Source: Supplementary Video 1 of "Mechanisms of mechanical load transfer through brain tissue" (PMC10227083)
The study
The authors compress small cylinders (8 mm across, about 3 to 5 mm high) of fresh, stained human or pig brain in a rheometer, and at the same time film cells and blood vessels from below with an inverted microscope, to learn how a load on the whole tissue reaches its small-scale structures. The tissue is dead, so only passive responses can be seen.

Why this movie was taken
It is one of the recordings of a blood vessel. The sample is from the porcine corona radiata and is loaded and unloaded in uniaxial compression (10% maximum strain in the matching figure). The load acts perpendicular to the image, and the camera sees in-plane movement at the bottom of the sample. The stain is methylene blue, which marks nuclei dark and cell bodies and background more lightly; the camera is monochrome. Single panel, 20× objective; the full field of view is stated as about 327 × 245 µm. No clock or scale bar is seen in the frames supplied, and the frame interval is not stated.

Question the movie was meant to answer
How do the blood vessel and the brain tissue around it move when the sample is loaded and unloaded?

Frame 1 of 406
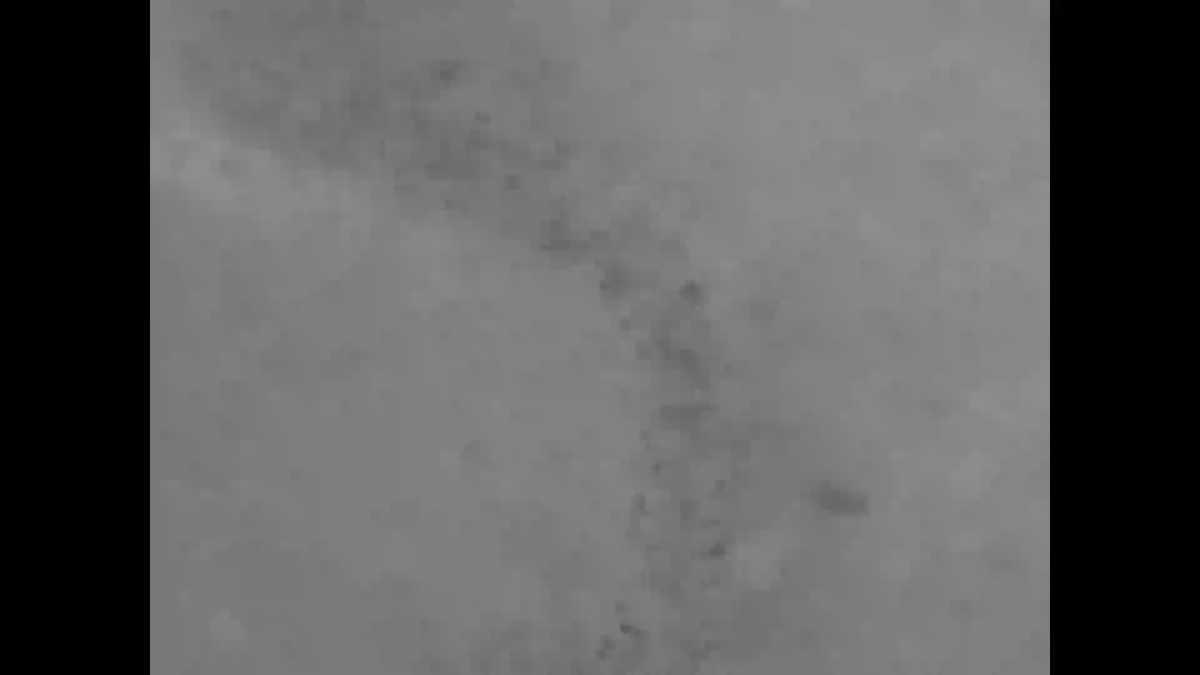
A small blood vessel crosses porcine corona radiata, the white matter where myelinated axons fan out between cortex and deeper brain. It appears as a curved, more heavily stained band, roughly 35 to 60 µm wide if the stated field applies, which suggests an arteriole or venule rather than a capillary. The small dark spots along it are probably nuclei of endothelial and mural cells in its wall, picked out by methylene blue. The paler surroundings would be axons, myelin, glia and extracellular matrix, none individually resolved. A dark, elongated body beside the vessel may be a glial nucleus or cell, and the pale strip along one flank may be perivascular space, though defocus could produce it too.

In life, such a vessel carries pressurised blood, and its muscle or pericytes adjust its calibre. Here there is no flow or active tone, so any motion must be passive. Soft, water-rich brain squeezed along one axis tends to spread sideways, and the test is whether a vessel wall, stiffened by collagen and basement membrane, travels with that tissue, bends, or slips against it.

The vessel now curves continuously, with no visible tear or gap along it. This is presumably the near-unloaded reference state, but one frame cannot show the load.

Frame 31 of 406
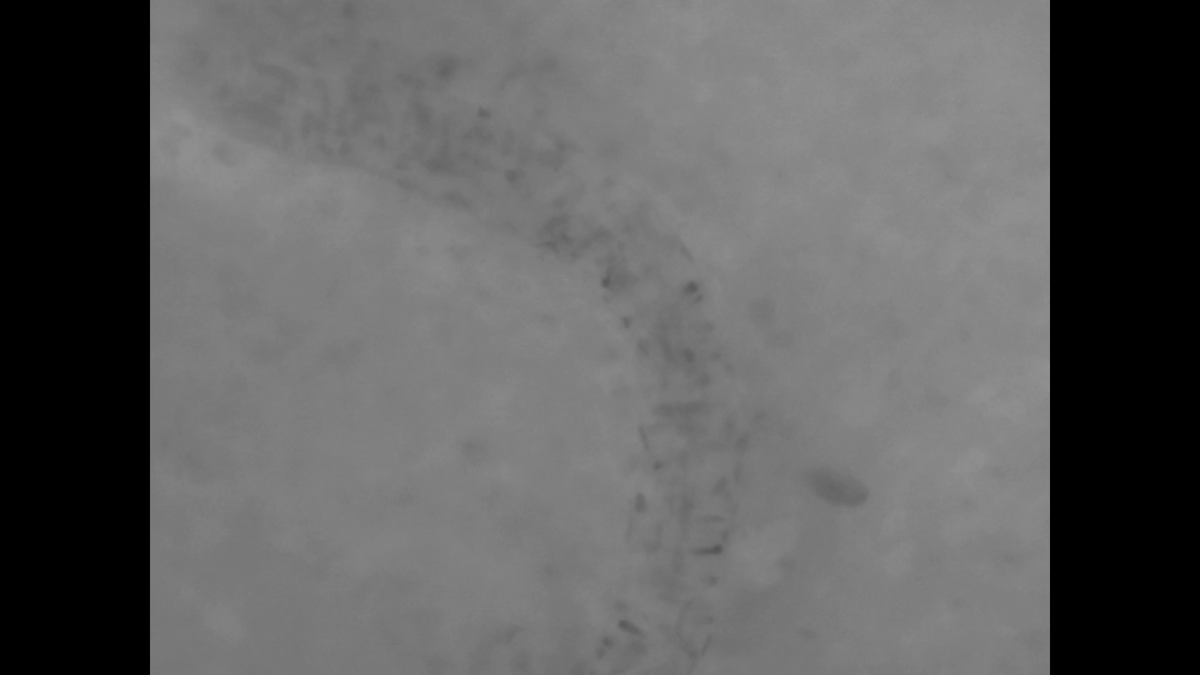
The white matter has already begun to move, while the vessel lags. The body beside the vessel drifts at least 2 µm toward the vessel's upper stretch, and spots in the tissue on both sides shift by about 1 µm. The wall nuclei move by only about half a micrometre, keep their places relative to one another, and leave the bend and calibre of the vessel unchanged. Compression has therefore probably started, and a little of its strain already reaches this bottom layer. Tissue and wall move in the same direction but not by the same amount, so coupling between them is only beginning to be tested.

The first frame was blurred by video compression, so the detail now visible is not a response. It does show the wall better. Along the lower stretch, short dark bars about 10 to 20 µm long lie across the vessel, as smooth-muscle nuclei wrapped around it would, while thinner streaks run lengthwise, as endothelial nuclei or wall edges would. That favours an arteriole, though only tentatively. The body beside the vessel, over 20 µm long, now looks too large for a glial nucleus; it may be a whole cell or something out of focus.

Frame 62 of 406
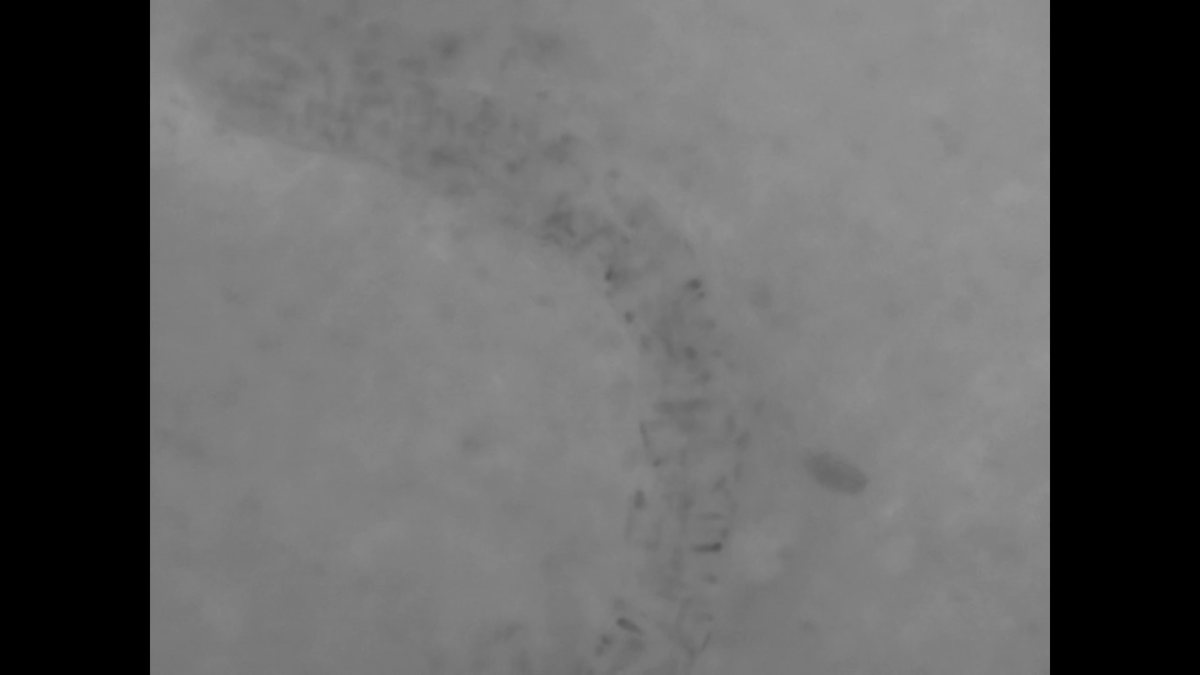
The white matter is now being displaced faster, and it begins to outrun the vessel. Nuclei in the lower wall shift by only 1 to 1.5 µm, and those at the bend by about 2 µm. The body beside them drifts 5 µm toward the vessel's upper stretch, and that upper stretch follows by 3 to 5 µm. A faint spot in the tissue just outside the bend moves between 5 and 6 µm, more than half of it shortly before this frame, although it had travelled little farther than the wall until then. A thin pale line starts to show along the outer, convex flank of the bend, where tissue and vessel are drawing apart.

This late quickening beside a nearly still wall is what loosening at the interface would produce. Shear through depth is another explanation: if the plate holds the lowest tissue, deeper and blurrier structures can travel farther. A stiff vessel segment resisting the motion would also give unequal displacements, and one focal plane cannot fully separate these. The inner edge of the upper vessel softens, so some tissue is probably also moving along the loading axis.

The vessel keeps its continuous curve and, in the lower stretch, its calibre, so it is mainly being carried and slightly tilted.

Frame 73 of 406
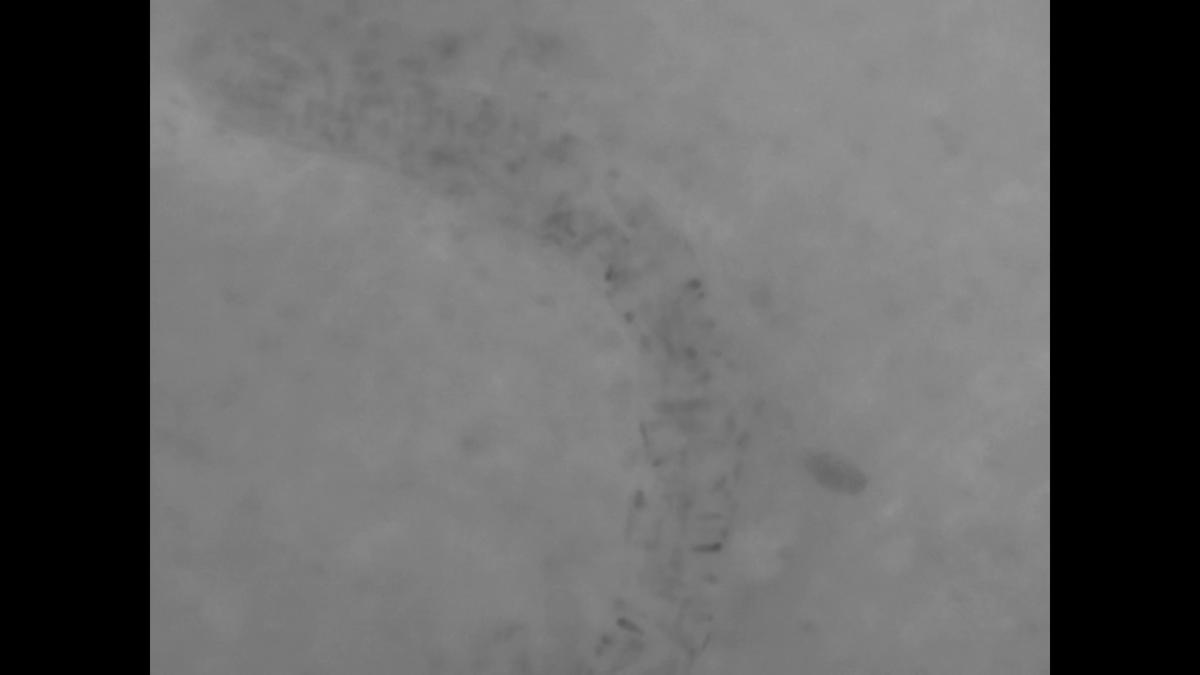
Nothing new can be learned here about the vessel or the white matter, because the recording repeats each picture for about 15 frames and this one is the same picture as at frame 62. The stillness is therefore not a pause in the tissue, and it shows neither relaxation nor firm attachment.

What stands is the state already reached: the lower wall has moved little, the body, the tissue outside the bend and the upper stretch have moved several micrometres, and a thin pale line marks the outer flank of the bend. Brain is known to relax under held strain as its fluid and matrix rearrange, but the next change of picture is needed to tell whether loading continues.

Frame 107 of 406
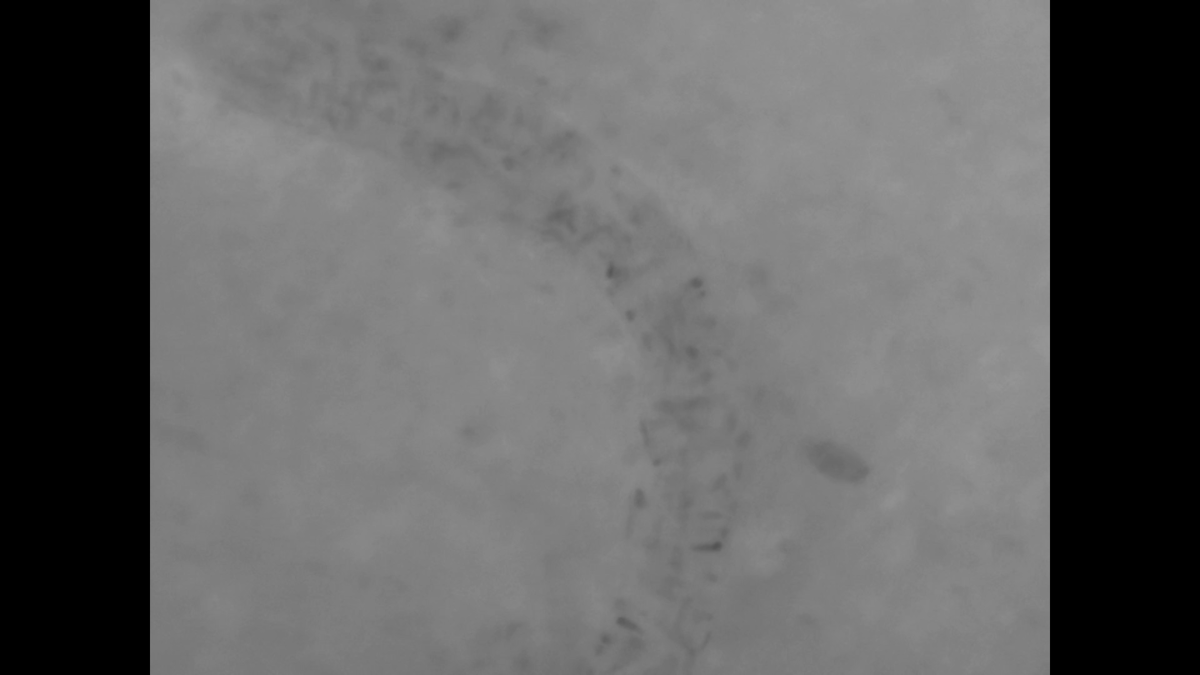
The white matter slides on past a vessel whose lower stretch has almost stopped. Nuclei in the lower wall move less than half a micrometre and those at the bend about 1 µm or less. The body beside the vessel drifts another 4 µm in the loading direction, tissue on the inner side of the curve goes about as far, and the faint spot just outside the bend moves 6 to 7 µm. The upper vessel stretch is carried along, by 2 µm near the bend and up to 7 µm farther away. Compression is therefore probably still acting on the tissue.

The pale line on the convex flank of the bend has widened into a strip roughly 10 µm across. Tissue there appears to be pulling away from the wall, perhaps opening a fluid-filled perivascular gap, although defocus could contribute. The authors describe this recording as detachment of the tissue around the lower vessel, with a sliding interface. Shear through depth above a restraining plate may add to the difference, but alone it would not be expected to follow the vessel's outline so closely.

The vessel remains continuous, with no clear change of calibre in its sharper lower stretch, so tilting about the bend fits better than collapse.

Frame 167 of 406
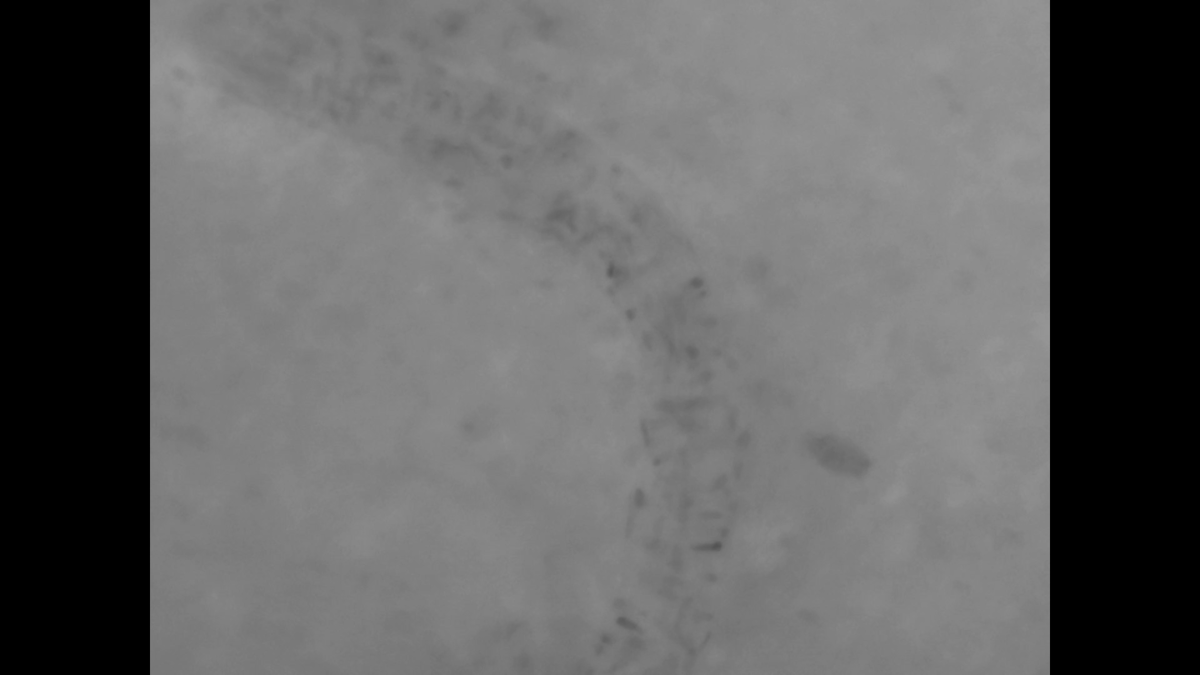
The tissue keeps deforming in the same direction, but more slowly, and nothing yet reverses as unloading might be expected to do. The body beside the vessel creeps 2 to 2.5 µm toward the upper stretch, roughly 40% of its earlier rate per frame. The faint spot outside the bend moves about as far, and the far end of the upper vessel 2 to 3 µm. Nuclei in the lower wall and at the bend stay within about a quarter of a micrometre, so nearly all the new tissue motion there is relative to the vessel.

Compression may be nearing its maximum, or the plates may already be holding while fluid and matrix redistribute. Brain is known to behave this way under held strain, but without a force trace the two look alike.

The pale strip along the convex flank of the bend widens a little further, as expected if the tissue continues to draw away from the wall there. This favours slip or shear in a thin layer around the vessel, without excluding shear through depth. The vessel's course near the bend and its calibre hardly change, so this slow deformation barely strains its visible lower wall in-plane.

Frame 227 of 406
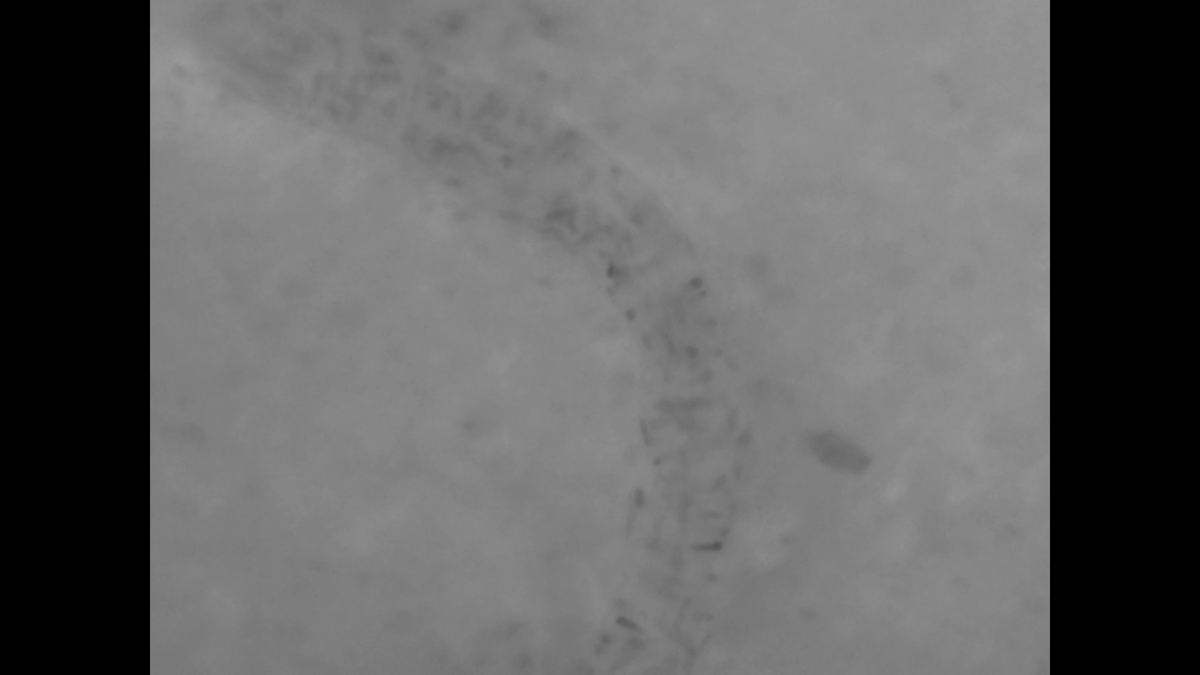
The white matter is still creeping in the loading direction, but the movement is dying away. The body beside the vessel drifts only about 1 µm toward the upper stretch, roughly half the distance it covered over the previous interval of equal length. The faint spot outside the bend moves by a similar small amount. Nuclei in the lower wall and at the bend show no displacement I can resolve, and the vessel keeps its course and calibre.

Steadily fading motion fits viscoelastic or poroelastic settling under a held strain better than compression at constant speed: fluid probably redistributes while the axon and matrix network rearranges. A loading ramp that slows before its turning point would look similar, and without a force trace this remains a guess. No elastic recovery appears, so unloading has probably not begun. Because the wall is still while the tissue beside it creeps, what motion remains is relative: the offset between them grows by roughly another micrometre.

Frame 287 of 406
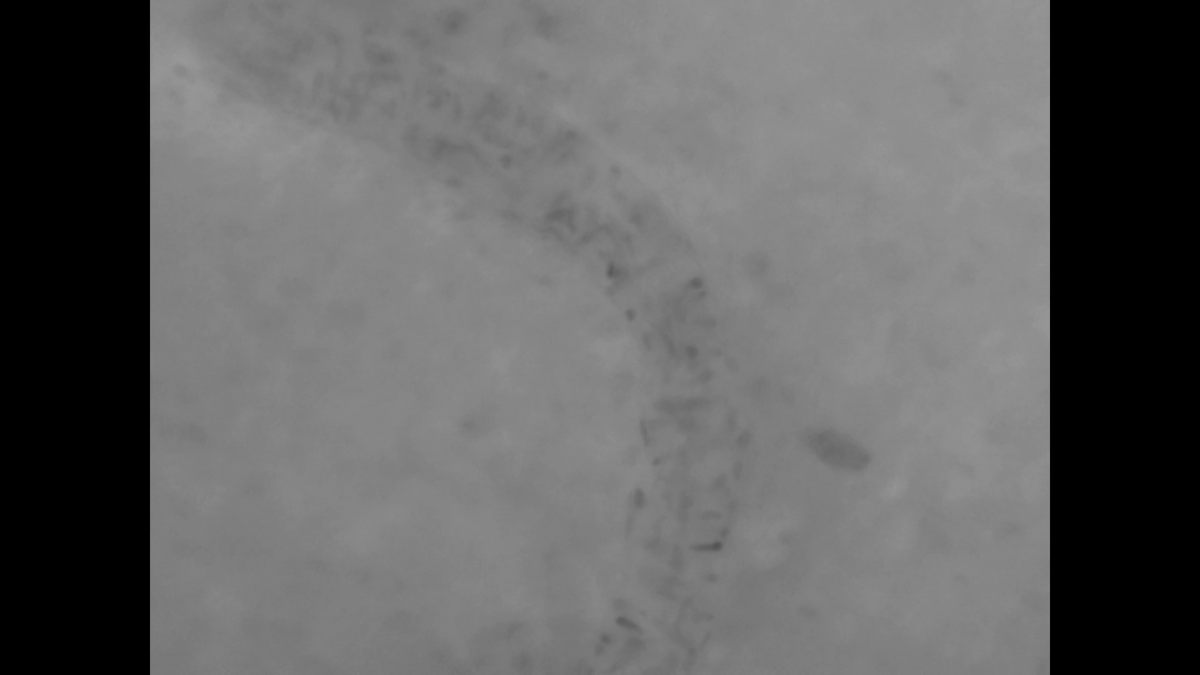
The white matter has almost settled. The body beside the vessel creeps less than about 1 µm farther toward the upper stretch, close to the limit of what I can resolve, after roughly 2 µm and then 1 µm over the two preceding intervals of equal length. Nuclei in the lower wall and at the bend stay in place, and the vessel keeps its course and calibre.

This long, fading tail favours relaxation under a held strain: the tissue's fluid and its axon and matrix network probably approach a new balance, although internal stress may still be falling unseen. A ramp at constant speed now looks unlikely. The offset between tissue and wall built up during loading persists and grows by only about half a micrometre, without elastic recoil, so unloading has apparently not begun. The pale strip on the convex flank of the bend stays open, nearly 15 µm wide. Whether tissue and vessel return along the same path once the load is removed will show how much of the deformation, and of the slip, is recoverable.

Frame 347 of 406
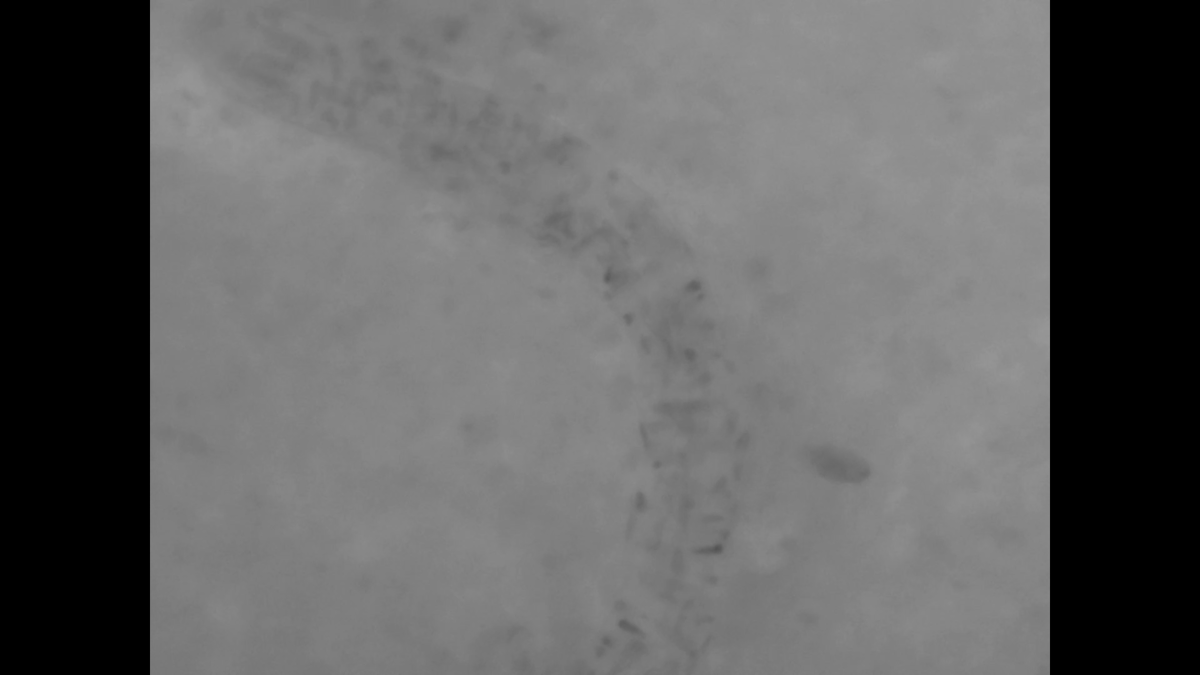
The white matter has begun to recoil, so the sample is probably being unloaded. The body beside the vessel reverses at the first new picture after frame 287 and drifts about 5 µm away from the upper stretch, recovering roughly 35% of its outward path. The upper vessel moves back 2 to 3 µm, and nuclei at the bend and in the lower wall return 1 to 2 µm. The motion is fastest early and then slows, as expected if elastic axon and matrix networks release stored strain.

The return does not simply mirror loading. The lower wall has already regained more than half of its small displacement, whereas the faint spot outside the bend returns about 2 µm after travelling some 16 µm outward, and pale tissue beside the lower wall regains only about a quarter. Near the bend, wall and tissue move back by similar amounts, so the offset between them mostly remains. That is what slip held by friction or lost adhesion would leave, although delayed viscoelastic recovery could contribute. The pale strip on the convex flank narrows but stays open.

Lengthwise streaks in the far upper wall become clearer, suggesting that it also shifts along the loading axis. The vessel stays continuous, its lower calibre unchanged.

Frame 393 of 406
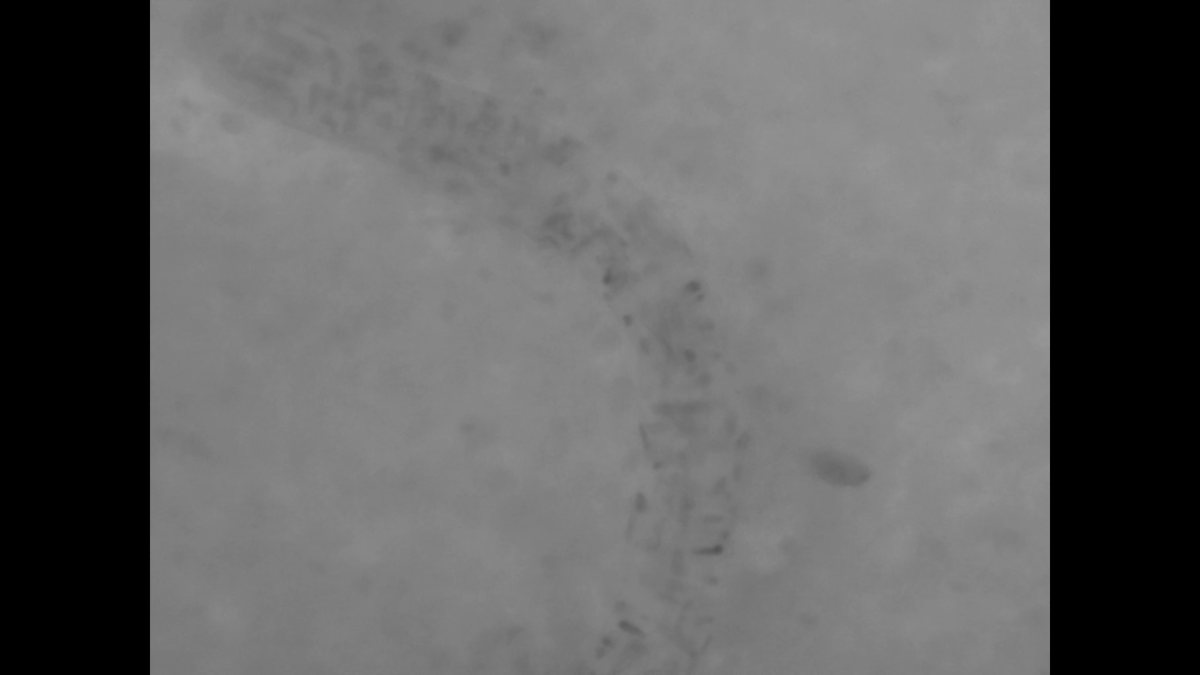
The white matter keeps recoiling, but more slowly. The body beside the vessel drifts another 1.5 µm or so away from the upper stretch, so it has regained a little under half of its outward path. The upper vessel moves back by about 1 µm, while nuclei at the bend and in the lower wall return half a micrometre or less. The recovery is fading much as the loading motion did, so it is probably a viscoelastic or poroelastic tail, with fluid re-entering and the axon and matrix network relaxing. A slow end to the unloading ramp would look similar.

The lower wall is now close to its starting place, with 70 to 80% of its small displacement regained, while the faint spot outside the bend has regained less than a fifth. The pale strip along the convex flank of the bend, absent as an open band at the start, dims and narrows but is still there. Tissue and vessel have therefore not come back into register, which suggests slip or separation at the wall that unloading does not close, at least within this time; slow recovery could still reduce it.

A rounded spot in the pale strip beside the inner flank of the upper vessel becomes clearer, so some tissue probably also changes depth. The vessel itself stays continuous, its lower calibre unchanged.

